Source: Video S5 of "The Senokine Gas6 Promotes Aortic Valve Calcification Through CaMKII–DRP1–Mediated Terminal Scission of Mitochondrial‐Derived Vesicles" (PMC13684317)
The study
The authors work with primary human valvular interstitial cells (hVICs), the resident cells of the aortic valve, grown in a pro-osteogenic medium that models valve calcification. They ask how mitochondrial-derived vesicles (small vesicles made from mitochondria) are produced and whether the secreted protein Gas6 affects this, by comparing cells given a control siRNA with cells given an siRNA against Gas6.

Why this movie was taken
It is the control (non-targeting siRNA, siCtrl) for the live imaging of single mitochondria in pro-osteogenic medium. Mitochondria are stained with the live dye PKmito Deep Red, shown here in cyan on black; it is the only marker. The paper describes the mitochondria filmed as donut-shaped. Single panel, time-lapse confocal microscopy, one frame every 25 s, 22 frames, printed clock from 0.0 to 525.0 s. Scale bar 1 µm (white line, bottom right).

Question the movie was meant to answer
How does the shape of a single mitochondrion in a control cell change over about 9 minutes, including any part that projects from it?

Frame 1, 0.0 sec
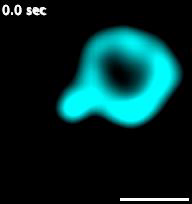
A valvular interstitial cell normally maintains the aortic valve's matrix, but in pro-osteogenic medium it is pushed toward a mineral-depositing, bone-like state that stresses its mitochondria. This movie follows one mitochondrion in a control cell, where the siRNA targets no gene and Gas6 should still be made. Mitochondria constantly remodel by fusion, fission and pulling along the cytoskeleton. They can also shed small vesicles that, in other cells, carry selected or damaged cargo to lysosomes or peroxisomes, sometimes from thin tubules drawn out of the membrane and cut by the fission machinery. The question is what the mitochondrion's body and any projection do over nine minutes.

At the start the mitochondrion is a closed donut about 1.4 µm across, its tubule curled around an unstained centre that is probably cytoplasm. In other cells, donuts form under oxidative or depolarising stress, when a tubule's ends fuse or it bends on itself. A blunt, stained knob about 0.4 µm wide projects from one side, continuous with the ring at this resolution. It could be an early bud, a leftover tubule end or a touching neighbour. The opposite outer side carries only a broad bulge, and no separate vesicle is visible.

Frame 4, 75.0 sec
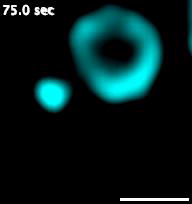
The donut mitochondrion is pinching off its knob. Within 25 s the connection narrows and dims into a neck, which is fainter still at 50 s while the ring wall beside it thins and indents. By 75 s the knob is a separate round body about 0.5 µm across, with a dark gap of roughly 0.2 µm from the ring. The progressive thinning favours a bud or tubule end over a touching neighbour.

The ring is again smooth and closed, so it probably resealed at the neck. Pulling by motors or actin may have stretched the neck, with Drp1 making the cut as in other cells, but neither is labelled here. The released body stays strongly stained while much of the ring dims, so it probably contains inner membrane, which this dye labels. Classical mitochondrial-derived vesicles are usually smaller, about 0.1 µm; blur enlarges the body, but it could also be a small fission fragment. A tether too thin or out of focus to see is still possible.

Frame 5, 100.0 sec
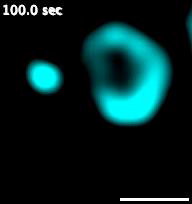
The released body and the donut mitochondrion now move independently, which strengthens the case that the cut was complete, although a slack tether too thin to see could still allow it. In 25 s each shifts about 0.3 µm in roughly opposite directions, so drift of the whole field cannot explain it, and the gap widens to about 0.35 µm. That net movement is far slower than sustained motor transport (often near 1 µm/s), so passive jostling in crowded cytoplasm or brief tugs are likelier.

The body keeps its size and strong stain, with no sign yet of losing its inner-membrane dye. The donut deforms: it lengthens, its hole narrows, and the wall facing the body becomes faint and indented while the far lower arc thickens and brightens. Inner membrane and matrix may be shifting into that arc, or the ring may be tilting out of focus. The faint wall leaves the earlier suggestion of a resealed ring uncertain.

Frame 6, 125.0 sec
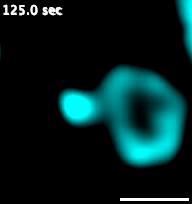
The donut and its detached body are joined again: a stained bridge, almost as strong as the ring wall beside it and stronger than the last neck before the split, now spans the 0.35 µm gap seen 25 s earlier. Blurred overlap of two close membranes would be expected to leave a darker gap at this spacing, so stained membrane probably lies between them. The body may have begun to refuse with the ring. Fission followed within a minute by refusion ("run and kiss") is common in HeLa cells and fibroblasts [PMC3359327]. Alternatively, a thin tether was never cut and has now shortened or come into focus. A reconstruction of this event from the study's z-stacks keeps the body separate at 75 and 100 s, which favours a real cut, but it repeats the 100 s volume at 125 s and so cannot test the rejoining.

Both parts moved about 0.65 µm in broadly the same direction, while the neighbour's edge did not follow, so field drift is unlikely; a shared cytoplasmic push or a physical link fits better. Their relative approach is only about 0.25 µm. The body stays much brighter than the bridge and adjacent wall, so free mixing of stained inner membrane is not evident. The wall facing the body is stained again while the lower arc dims, fitting a change in tilt or focus as well as returning membrane.

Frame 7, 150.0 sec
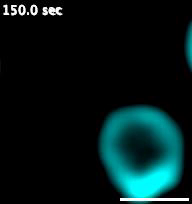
The donut mitochondrion has lost its satellite body from view: within 25 s both the bright body and its bridge vanish, leaving the wall where they joined smooth and evenly stained. Most simply, the contact was brief and the body moved out of the focal plane. Complete refusion is also possible, since membrane dye can spread across a micron within seconds. However, the stain in view falls by about a quarter, more than the body alone had held, whereas refusion within the plane should have kept it. Part of the ring has therefore probably left focus too. Loss of dye through depolarisation or degradation would be unusually abrupt and cannot be tested here.

The ring becomes rounder: its hole stays about 0.6 µm long but widens from roughly 0.4 to 0.5 µm, so the inward bending of its wall has relaxed. Its lower arc is now thick, intensely stained and drawn to a blunt point, partly hidden by the scale bar. Because that arc was already bright, it probably reflects local inner membrane or tilt, though the body lying over it, or a new bud, remains possible. The ring moved about 0.5 µm, farther than its neighbour appears to, so field drift probably explains only part of it.

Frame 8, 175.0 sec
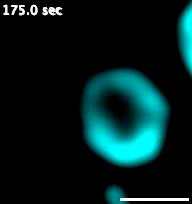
The donut mitochondrion stays closed while its lower wall relaxes from a blunt point into a smooth, thick crescent, so the earlier hint of a new bud there is not borne out as a growing projection. The intense stain stays with this arc as the ring moves about 0.55 µm, and spreads farther along one side. This favours a feature of the ring, such as more inner membrane or a tilted wall, over the lost body lying on top. The hole narrows and lengthens obliquely and a slight corner forms on one flank, suggesting uneven tugging or rotation.

A small stained body, roughly 0.3 µm wide, now lies about 0.25 µm beyond the crescent, partly out of view. It could have been cut from the former point, but no neck is seen. Since the neighbour moves in a similar direction, shared drift may simply have brought it into view: had it kept this distance from the ring, it would have lain outside the field 25 s earlier. It is dimmer than the lost satellite and about a quarter-turn around the ring from where that last touched. It may therefore be a different body, although a satellite that had moved and partly left focus could look the same.

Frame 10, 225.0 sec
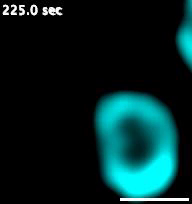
The donut mitochondrion stays a closed loop while it is stretched, and its brief new corner does not grow into a projection. At 200 s the ring is a teardrop, with a stained spot in a corner roughly opposite the crescent and a straight, fainter wall between them. By 225 s the corner has rounded, the spot has spread into a broader arc, and the ring is an oval about 1.6 µm long. A local cytoskeletal tug that slackened would fit, as would the lost satellite passing over the wall.

Most of the 0.45 µm displacement occurs in the last 25 s, while the neighbour's edge does not follow, so field drift explains little of it. The crescent stays most strongly stained through these changes, which supports a lasting local excess of inner membrane or depth of tubule. Faint stain now veils the hole, probably from tilt or out-of-focus wall. The small body beyond the crescent left view by 200 s, before the ring moved much, with no visible fusion.

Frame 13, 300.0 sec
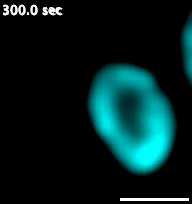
The donut mitochondrion remains a closed loop and flexes, first relaxing to a rounder shape about 1.5 µm long, then stretching into a slanted oval about 1.65 µm long, with no bud or tubule projecting from it in this plane. The study's three-dimensional reconstruction does suggest small irregular bulges on the flank away from the neighbour at 250 and 275 s, which this plane would miss, though they could be reconstruction noise. The ring's sideways move and return up to 275 s match the neighbour's and are probably shared drift. By 300 s the ring has shifted about 0.45 µm while the neighbour does not follow, so this movement and the stretch are probably its own, perhaps from a cytoskeletal tug or a shove from surrounding cytoplasm.

The intensely stained crescent shrinks to a compact patch at one end, mostly in the last 25 s, when both flanks brighten. Inner membrane may be spreading around the tubule, which would weaken the idea of a fixed excess there; as the hole also narrows and veils again, tilt is equally likely. A shallow notch now dents the flank facing the neighbour. It could be a bend, overlapping tubule ends or an early constriction, but one frame cannot establish fission.

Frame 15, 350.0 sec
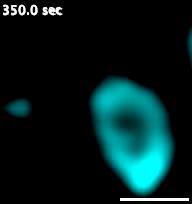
The donut mitochondrion remains one closed loop while its outline is pulled out unevenly. By 325 s the notch is gone, so it was probably a bend or tilt rather than a fission site. A blunt corner forms at the end away from the crescent, with a straight, fainter wall below it. By 350 s the corner softens and the crescent end tapers, lengthening the ring to about 1.8 µm, the longest so far. The crescent end advances about 0.3 µm while the other end follows by less than 0.2 µm and the neighbour barely follows, so a local tug is likelier than drift. The strongly stained patch grows again at the crescent end, which revives the idea of a lasting excess of inner membrane there, though tilt remains possible. The taper has no neck and is not yet a distinct projection.

A dim, tailed body about 0.35 µm long appears roughly 0.85 µm beyond the flank below the corner. With no neck or tether seen, it may have been shed from the corner, but more likely drifted into focus; it could even be the lost satellite.

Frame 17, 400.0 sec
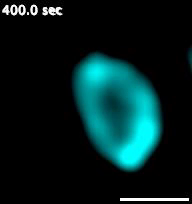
The donut mitochondrion keeps its closed loop and stays stretched to about 1.8 µm. The tapered crescent end gains no neck and does not elongate into a tubule, so in this plane it is not seen budding. At 375 s the flank away from the neighbour bends into a shallow dent and shoulder while the hole veils. By 400 s that flank is smooth and the hole has partly reopened, as expected of a flexing or tilting ring. The plane may be incomplete here: the study's three-dimensional reconstruction shows a narrow-necked side projection about 0.45 µm long at 375 s, on the same flank but nearer the end opposite the crescent, where this plane is unstained. It is gone at 400 s, so it could be a fleeting tubule, a passing body or reconstruction noise.

The crescent's strong stain shifts from a compact cap to a band along the flank facing the neighbour, and a second bright spot appears at the opposite corner. Inner membrane may be redistributing, but tilt could deepen the optical path at both bends. In these last 25 s the whole ring moves about 0.45 µm, while the neighbour does not follow, so a tug or cytoplasmic flow is likelier than drift.

Two dim bodies lie well away from the ring at 375 s and are lost by 400 s. Neither shows a connection in this plane, so their origin remains unknown.

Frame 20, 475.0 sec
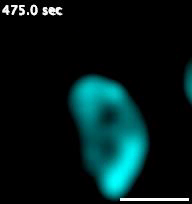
The donut mitochondrion gains and loses another small body, and its ring looks less firmly closed. At 425 s the flank away from the neighbour ends bluntly and a weakly stained gap separates it from the crescent. A body about 0.4 µm wide sits at this gap, joined to the crescent end by faint stain and to the flank by still less. In the study's three-dimensional reconstruction the body is broadly joined to the crescent end and by a thin link to the flank, so it may be an outgrowth where the loop has opened. By 450 s the ring looks closed and a brighter, tailed body lies at the opposite end. The bridge to it holds only about a tenth of the body's stain, and the reconstruction shows two separate, almost touching surfaces.

If it is the same body, it was released and travelled about 1.4 µm in 25 s, so a tether sliding around the ring or motor transport is possible; two separate bodies are equally so. No neck was seen forming, so budding and docking cannot be told apart. By 475 s the body is gone, having left focus or perhaps merged into the now broader end.

The ring then shifts about 0.35 µm, probably with its neighbour. Faint stain crosses its hole, as it does in the reconstruction, and the flank dims again, suggesting folding or an inner strut as well as tilt. The crescent end protrudes as a blunt, strongly stained lobe, still without a neck.

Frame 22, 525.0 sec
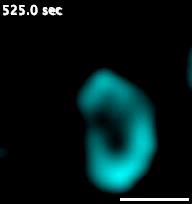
The donut mitochondrion ends the movie with its loop possibly opening, and without having budded at the crescent end. That end rounds up over 50 s, so the blunt lobe seen at 475 s was a passing deformation of the tubule. At 500 s the stain crossing the hole is gone, which supports folding or tilt, and the flank away from the neighbour is a faint wall between two strongly stained ends. The study's three-dimensional reconstruction shows this flank as a thin but continuous wall at 500 s, so a faint flank need not be broken. By 525 s most of that flank is stained again, but a nearly unstained gap of about 0.25 µm separates it from the end opposite the crescent. This could be a break or a stretch of wall out of focus; it lies at the other end of the flank from the 425 s gap, which argues against one fixed break. The reconstruction appears to stop before this last state.

The stain is now more even, as expected if inner membrane redistributes or the ring lies flatter. Ring and neighbour move similarly, so drift dominates. A dim body over 1 µm away shows no connection.

Overall, this control mitochondrion stayed mostly ring-shaped. A knob detached and apparently rejoined early, a second body appeared briefly at 425 to 450 s, and no projection lasted.

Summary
In pro-osteogenic medium, this control valvular interstitial cell holds a donut mitochondrion, a form linked in other cells to oxidative or depolarising stress and, in maturing osteoblasts, to making mitochondrial-derived vesicles [PMC11371665]. Mitochondria remodel by fusion, fission and cytoskeletal pulling, and can shed vesicles carrying selected cargo. At 0 s the ring is about 1.4 µm across with a blunt, stained knob. The connection thins from 25 to 50 s, and by 75 s the knob is a separate body about 0.5 µm wide. The gap widens at 100 s, a stained bridge spans it at 125 s, and body and bridge are gone from view by 150 s, through refusion or loss of focus. The ring then flexes and stretches to about 1.8 µm by 350 s, with strong stain recurring at one end. A small body is joined to it at 425 s, and a similar one lies almost detached at the other end at 450 s. At 525 s its wall shows a possible gap. The forces and the fission machinery are unlabelled, so the mechanisms remain inferred.

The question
The control mitochondrion remains mostly a ring, changing from a rounded donut to a longer, slanted oval that may be opening at the end. Its one projection followed through narrowing is the knob at 0 s, which apparently detaches by 75 s, seems joined again at 125 s and is absent from 150 s. A second attached body is seen at 425 s. Later corners, lobes and tapers (350 and 475 s, for example) relax without necks or lasting tubules in this plane. The study's three-dimensional reconstruction also separates the knob at 75 and 100 s, which favours a real cut, and suggests brief side projections that the plane misses. The movie answers the shape question clearly but the projection's fate only partly: sampling every 25 s and loss of focus hide whether it was refused or drifted away. It cannot establish that the body is a mitochondrial-derived vesicle; these usually measure 0.07–0.15 µm by electron microscopy [PMC9189329]. Nor can one control mitochondrion show any effect of Gas6.

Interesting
1. The detached body appears to rejoin the ring (100–125 s). This could be fission followed by quick refusion, a common sequence in other cells [PMC3359327], or a tether never cut; simple blur is unlikely because the bridge is nearly as strong as the wall. In the study's Gas6-depleted movie, a body described as tethered also shows a 0.3 µm gap in one frame and then reconnects, so a gap in one plane does not prove a cut. The reconstruction repeats its 100 s volume at 125 s and cannot decide. Confidence is moderate for contact, low for its nature. Fast volumetric super-resolution imaging with an outer-membrane marker, plus photoactivation of matrix GFP in the ring, would test for continuity and content exchange.

2. Strong stain keeps returning to one end of the ring (125–475 s), then evens out. This could reflect denser cristae, a thicker tubule or tilt; the dye's uptake also depends on membrane potential [PMC8161535]. The pattern is clear, but the cause is uncertain. Three-dimensional STED imaging of cristae, with a ratiometric potential sensor, would separate structure, optical depth and membrane potential.

3. The flank shows weak gaps at different positions (425 and 525 s). The ring could be opening and resealing, or bending out of focus; at 500 s a similarly faint flank is continuous in the reconstruction. Confidence in true opening is low. Volumetric imaging with matrix and outer-membrane labels, followed by correlative electron tomography, would show whether the tubule breaks; Drp1 or mitofusin depletion would test the machinery.

